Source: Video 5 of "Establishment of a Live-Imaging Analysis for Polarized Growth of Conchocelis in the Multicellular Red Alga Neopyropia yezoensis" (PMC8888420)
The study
The authors set up spinning-disc confocal live imaging of conchocelis, the filamentous stage of this seaweed, to study tip growth and cell division of its apical cells.

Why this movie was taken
It follows cytokinesis in an apical cell (strain U-51, no cytoskeletal drug) in medium with 5 µM FM1-43, a dye for plasma membrane and intracellular membranes such as vesicles. The view is a cropped part of the cell. Four stacked panels, unlabelled; order inferred from the matching figure and their look: 488 nm excitation (FM1-43 plus chloroplast autofluorescence), 561 nm (chloroplast autofluorescence only), merge (488 green, 561 magenta; green alone is FM1-43, whitish overlap is chloroplast), and bright field. Images come from 11 planes 1 µm apart, every 10 min; the printed clock runs from 0 to 360 min. Time 0 is about 5 h after dye addition. No scale bar is visible in the frames supplied.

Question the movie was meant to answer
How are FM1-43-stained membranes and the chloroplast distributed over time during cytokinesis?

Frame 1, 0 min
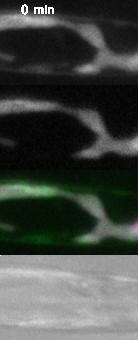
The system is an apical cell of a conchocelis filament, which grows at its tip and then divides crosswise to leave a new subapical cell behind. In red algae generally, cytokinesis is centripetal: the plasma membrane furrows inward from the cell periphery while septum wall is laid down behind it, presumably fed by vesicles. The cell must also share out its chloroplast, here a long, branched body lying in the furrow's possible path. FM1-43 inserts into the plasma membrane and enters the cell with internalised membrane, so the movie can test where membrane gathers as the cell divides, and what happens to the chloroplast there.

At this point the cell has not visibly begun to partition. The chloroplast, seen by its own pigment fluorescence, runs unbroken along one flank and then crosses to the other, with a narrow stretch between, and neither the dye nor bright field shows a cross-wall. FM1-43 faintly outlines the cell sides, but it is already enriched in two diffuse patches facing each other across the cell, one without chloroplast signal, the other overlapping the chloroplast. These may be two sides of a cortical membrane band prefiguring the division site, though ordinary endomembrane clusters could look the same. The dark interior is unstained, so nucleus and vacuole cannot be distinguished.

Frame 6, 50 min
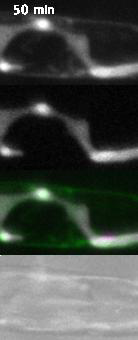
The chloroplast is being remodelled before any visible cytokinesis. Its lobe on one flank first persists, then withdraws mostly between 30 and 40 min. The branch facing it on the same flank first extends, then has shortened by 50 min, leaving a wider chloroplast-free stretch of cortex. On the opposite flank the broad ribbon draws together into a compact, bright knot, but the oblique arm still joins it to the rest, so the chloroplast has not been cut here. This could be early clearing of a division path, though ordinary chloroplast movement and rotation of lobes through the optical planes would look similar.

FM1-43 marks the cleared cortex and, by 40 to 50 min, faint strands just inside it, probably endomembrane or cytoplasm around an unstained compartment. By 50 min a small FM1-43 grain also sits on the opposite cortex, just beyond the knob and without pigment, so some membrane now lies at both flanks. The knob-like gathering of chloroplast brightens in the chloroplast-only channel as well, so it is not evidence of membrane delivery alone. The patches seen at the start have spread and shifted rather than sharpening into a band or furrow, which weakens my suggestion that they prefigured the division site.

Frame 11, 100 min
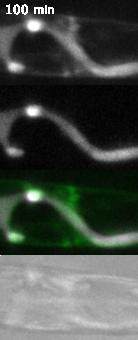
The cell is now gathering endomembrane at two facing stretches of cortex, probably preparing a division site. Between 60 and 80 min FM1-43 builds up as grainy clusters on both flanks, where the chloroplast-only channel is dark, so this is membrane rather than pigment. By 100 min the cluster beyond the chloroplast knot has become a short column reaching inward from the cortex, growing from the place where the first grain appeared, while the opposite one remains a few small puncta. Vesicles delivered for furrowing would look like this, as might the first infolding of plasma membrane; the images cannot separate them. The clusters lie roughly half a cell width along the filament from the cortical patch seen at 0 min, so that patch did not mark this site in advance.

The chloroplast has lost the bulge on its oblique arm, leaving a smoother, thinner strap that still passes unbroken between the clusters. It therefore remains undivided in the probable division plane. Bright field shows a new contrast boundary there at 100 min, perhaps reorganised cytoplasm, but no complete septum.

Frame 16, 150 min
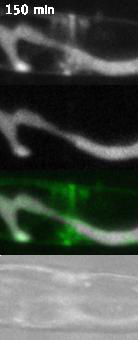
The cell now appears to be starting cytokinesis, turning gathered membrane into a partition. From 110 to 130 min the FM1-43 clusters on both flanks grow inward as grainy columns until they reach the chloroplast strap. By 150 min the upper column has sharpened into a thin line perpendicular to the cortex, flanked by diffuse patches, while the opposite side remains grainy with a bright cortical spot. The line is probably infolding plasma membrane and the grainy material vesicles or other endomembrane feeding it. Bright field supports a furrow with a shallow kink in the upper cell outline, but no complete septum.

The chloroplast knot spreads out by 120 min, so it was a temporary fold or gathering rather than a step in division. The strap then shifts inward and, at 150 min, is clearly thinner beside the membrane line, though unbroken. Furrow pressure, stretching or the plastid's own division machinery could cause this, as could rotation of a flat strap; one time point cannot decide.

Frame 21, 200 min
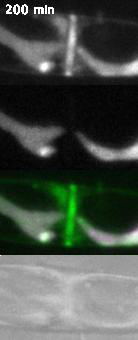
The cell appears to close its partition and divide the chloroplast, with both steps finishing close together. FM1-43-stained membrane sharpens on the second flank by 170 to 180 min, so two ingrowths face each other with the chloroplast between them. They nearly meet at 190 min, and by 200 min one bright line crosses the cell, matched in bright field by a cross-boundary. This supports centripetal furrowing. Grainy membrane persists mainly on the side of the branched chloroplast, perhaps vesicles still feeding the septum or endomembrane gathered there, with fewer grains at the septum's opposite base in the other daughter.

The chloroplast still crosses as a thin bridge at 190 min, but at 200 min its pigment signal is interrupted and two tapered ends point at the septum. The strap does not narrow steadily: it is very thin on the branched side of the plane at 170 min, thicker at 180 min, then thinnest just across the plane at 190 min. That is hard to reconcile with one slowly tightening constriction at a fixed point, and suggests the strap was still shifting between the ingrowths. The closing furrow may then have pinched it, but plastid division machinery could have acted within the same ten minutes. Red algal septa commonly form with a central pore that a pit plug later fills (PMC5349422); any such pore is unresolved here, so complete sealing is not shown.

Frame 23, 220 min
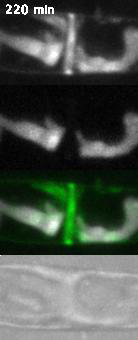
The two daughter cells are now settling on either side of a stable partition, and their cut chloroplast ends are changing shape beside it. The tapered ends seen at 200 min blunt by 210 min. By 220 min one ends in a dense knob with a small side spur, while the other keeps only a short, thin horn beside the septum. The pigment-free gap is no wider at 220 min than at 200 min, so the chloroplasts are not pulling back; any elastic recoil must have been over by 200 min. The gap persists in each frame although both ends keep moving, which supports true severing rather than a bridge lost from focus. Relaxation of the stretched ends or active reshaping could both round them up.

The FM1-43 line stays straight and continuous, brightest where it meets the cortex at one end, so the ingrowth appears finished; wall thickening cannot be judged here. Grainy membrane around it thins and, by 220 min, is mostly a strand running from the septum along the cortex on the branched-chloroplast side. At 210 min a few grains also lie at the septum's opposite base in the other daughter, before the chloroplast moves over that corner. This could be leftover vesicles dispersing, or endomembrane in a cytoplasmic strand. In the other daughter, a rounded bright-field boundary sharpens around the unstained compartment, possibly a vacuole.

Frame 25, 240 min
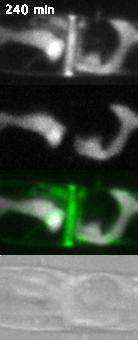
The two daughter cells are now remodelling their interiors around a finished partition. The septum membrane holds its place and shape, brightest at its cortical ends. The cut chloroplast ends round up and edge toward the septum, narrowing the pigment-free gap by a third to a half between 220 and 240 min. The two plastids therefore crowd the new partition from both sides without rejoining. In the branched-chloroplast daughter the spur merges into a smooth, club-shaped end that stays close to the septum. In the other daughter the thin horn thickens into a blunt lobe, while the chloroplast's far arm extends into a hook along the opposite cortex. That chloroplast now curves around the rounded compartment, perhaps moulded by a swelling vacuole, though the arm may simply have rotated into view.

FM1-43-stained endomembrane shortens from a strand into a grainy cloud beside the septum, with a faint patch appearing across it by 240 min. This fits dispersal or recycling of membrane, but delivery for septum maturation remains possible. The club's tip is brightest in the dye channel, so membrane may overlap it; strong pigment signal there makes this uncertain.

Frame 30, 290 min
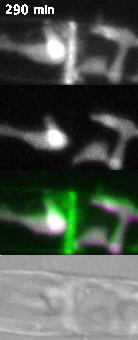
The two daughter cells keep reshaping their chloroplasts while the partition stays put and gains FM1-43 signal. From 240 to 290 min the septum brightens by about a fifth, while the daughters' side membranes show no steady rise. More membrane may be joining the partition, though dye reaching it slowly or its membranes flattening edge-on would look the same. A stained rod lying across the branched-chloroplast daughter at 250 min is gone by 270 min and is not a second septum.

In that daughter the club's end gathers into a compact, very bright knob from 250 to 260 min and stays that way, with a side spur reaching toward the cortex by 260 min. The chloroplast-only channel brightens strongly too, so pigment contributes much of the bright tip; both channels saturate there, so overlapping membrane is not excluded. The plastid is probably folding or thickening in depth, as in the earlier temporary knot. The other daughter's chloroplast draws its lobe into points, then straightens its curved arm by 290 min. The lobe's link to that arm is now narrow and dim, but tilting out of the imaged depth could explain this as well as thinning.

FM1-43-stained endomembrane contracts from a cloud into a wedge between knob and septum but does not dim, which could be partial clearance, crowding by the spur or continued local trafficking. Small puncta appear at the septum's opposite base at 280 min, perhaps late delivery or recycling. The dye-only fringes on chloroplasts at 280–290 min probably reflect movement between exposures.

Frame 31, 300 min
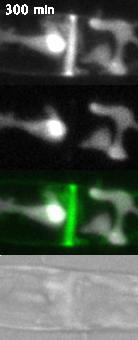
The two daughter cells keep moving their chloroplasts around a partition that holds its place. With both cortical junctions back in view after the whole filament shifted slightly, the FM1-43-stained septum is one continuous line, brightest where it joins the side membranes, probably because membranes overlap or curve there.

In the branched-chloroplast daughter the plastid keeps its dense knob beside the septum while the side spur fades and shortens. In the other daughter the lobe draws its point back from the septum by roughly a fifth of the cell's width and now abuts the foot of the arm, so the dim link at 290 min was probably tilt or stretching, not a second cut. The arm along the opposite cortex meanwhile edges toward the septum. The dye-only fringes vanish, supporting movement between exposures.

A faint FM1-43 wedge remains beside the knob, and a short stained foot without pigment runs from the septum's base along the other daughter's cortex. This could be recycling or late membrane delivery.

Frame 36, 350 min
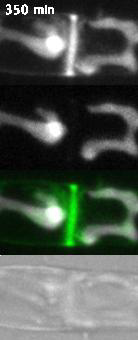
The daughter cell across the septum from the knob spreads its chloroplast along the cell periphery, while the partition stays fixed. One arm reaches along the cortex almost to the septum by 310 to 330 min, then draws back slightly by 350 min. The lobe stretches into an arch clearly continuous with the rest of the plastid, confirming that the dim link at 290 min was not a second cut. By 350 min the arch has flattened toward the opposite cortex, ending in a bulb at the septum's base. The two arms now frame a wide unstained compartment with a rounded bright-field edge. A vacuole may be pressing them outward, but active plastid movement or rotation could give the same shape.

The other daughter keeps its dense knob, and its side spur regrows, so such projections come and go. The FM1-43 wedge beside the knob persists rather than clearing, which favours a standing endomembrane pool or continued trafficking over leftover vesicles. A short stained strand links the septum's base to the new bulb at 350 min; its identity is unclear.

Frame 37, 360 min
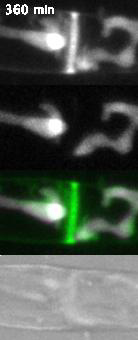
The daughter cell across the septum from the knob is still actively reshaping its chloroplast, while the partition it shares with its sister stays straight and continuous. In ten minutes the arm that had reached toward the septum shortens and curls into a hook, and the opposite arm buckles inward, its rounded bulb becoming a tapered tip at the septum's base. This rapid bending away from the cortex weakens my suggestion that a swelling vacuole was pressing the arms outward. Cytoskeleton-driven movement or cytoplasmic flow is more likely, though rotation may contribute.

FM1-43 now forms a broad patch around that tip, spreading along the cortex beyond the pigment. Endomembrane is probably collecting at the septum's base for recycling or continued delivery, but similar fringes on the moving chloroplast mean part of it could be displacement between exposures.

In the other daughter, the dense knob persists and its spur curves. The FM1-43 wedge looks fainter and more diffuse, so the movie ends without showing whether that membrane pool clears.

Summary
A conchocelis apical cell divides crosswise by building a membrane partition inward from its periphery, and it must share out one branched chloroplast. Until about 50 min the cell showed no partition, though its chloroplast was shifting lobes. From about 50 to 100 min, FM1-43-stained endomembrane gathered at two facing stretches of cortex, away from the patches present at the start. From 110 to 150 min these clusters grew inward as grainy columns, and one sharpened into a line, probably infolding plasma membrane. Both ingrowths nearly met at 190 min. By 200 min one stained line crossed the cell and the chloroplast's pigment signal was interrupted at the same place. The cut ends blunted by 220 min without pulling back, then edged toward the septum. The septum held its place, and its FM1-43 signal rose by about a quarter between 240 and 300 min. One daughter kept a dense chloroplast knob beside it from about 250 min, while the other repeatedly bent and extended its plastid arms until 360 min. Vesicle fusion, wall deposition and the force that cut the plastid were not resolved.

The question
The movie answers this clearly for overall distribution, but only partly for mechanism. FM1-43 membrane gathers first at opposite cortical sites (about 50–100 min), extends inward as grainy columns (110–150 min), and becomes one continuous septum by 200 min, still bright at 360 min. Grainy membrane lingers beside it, mostly on the knob side, with smaller, changing patches in the other daughter from about 200 min on. The chloroplast spans the division plane, unbroken at 150 min and a thin bridge at 190 min, then appears as two pieces from 200 min. The pigment-free gap is as wide at 200 as at 220 min, and the pieces stay separate even when they crowd the septum, which supports real separation. Vesicles cannot be told from other endomembrane, a small pore could remain unseen, and ten-minute sampling hides the final cut.

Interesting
First, chloroplast severing and apparent furrow closure fall within one ten-minute interval. In another dividing cell of the same study, imaged every 3 min, the chloroplast was pinched as the bright-field furrow reached it, and the gap opened between two frames without widening later. The furrow may pinch the plastid, or plastid division machinery may act in step with it. I am confident of the timing, not the cause. Imaging every 30 s with tagged FtsZ or dynamin, and blocking furrowing, would test this.

Second, endomembrane beside the septum is unequal: the knob daughter keeps a persistent pool, which shrinks from a cloud to a wedge after about 250 min, while the other shows smaller patches that come and go. Meanwhile the septum itself brightens. This could reflect continued septum or pit-plug building, or recycling. I am moderately sure of the asymmetry and unsure of its role. Tagged secretory and endocytic markers, brefeldin A washout and electron microscopy could distinguish these.

Third, sister chloroplasts behave differently: one keeps a compact end, the other keeps reshaping. This might reflect apical versus subapical fate, but it is one division and rotation contributes. Tracking many divisions in three dimensions with known tip direction, with and without actin or microtubule drugs, would test it.

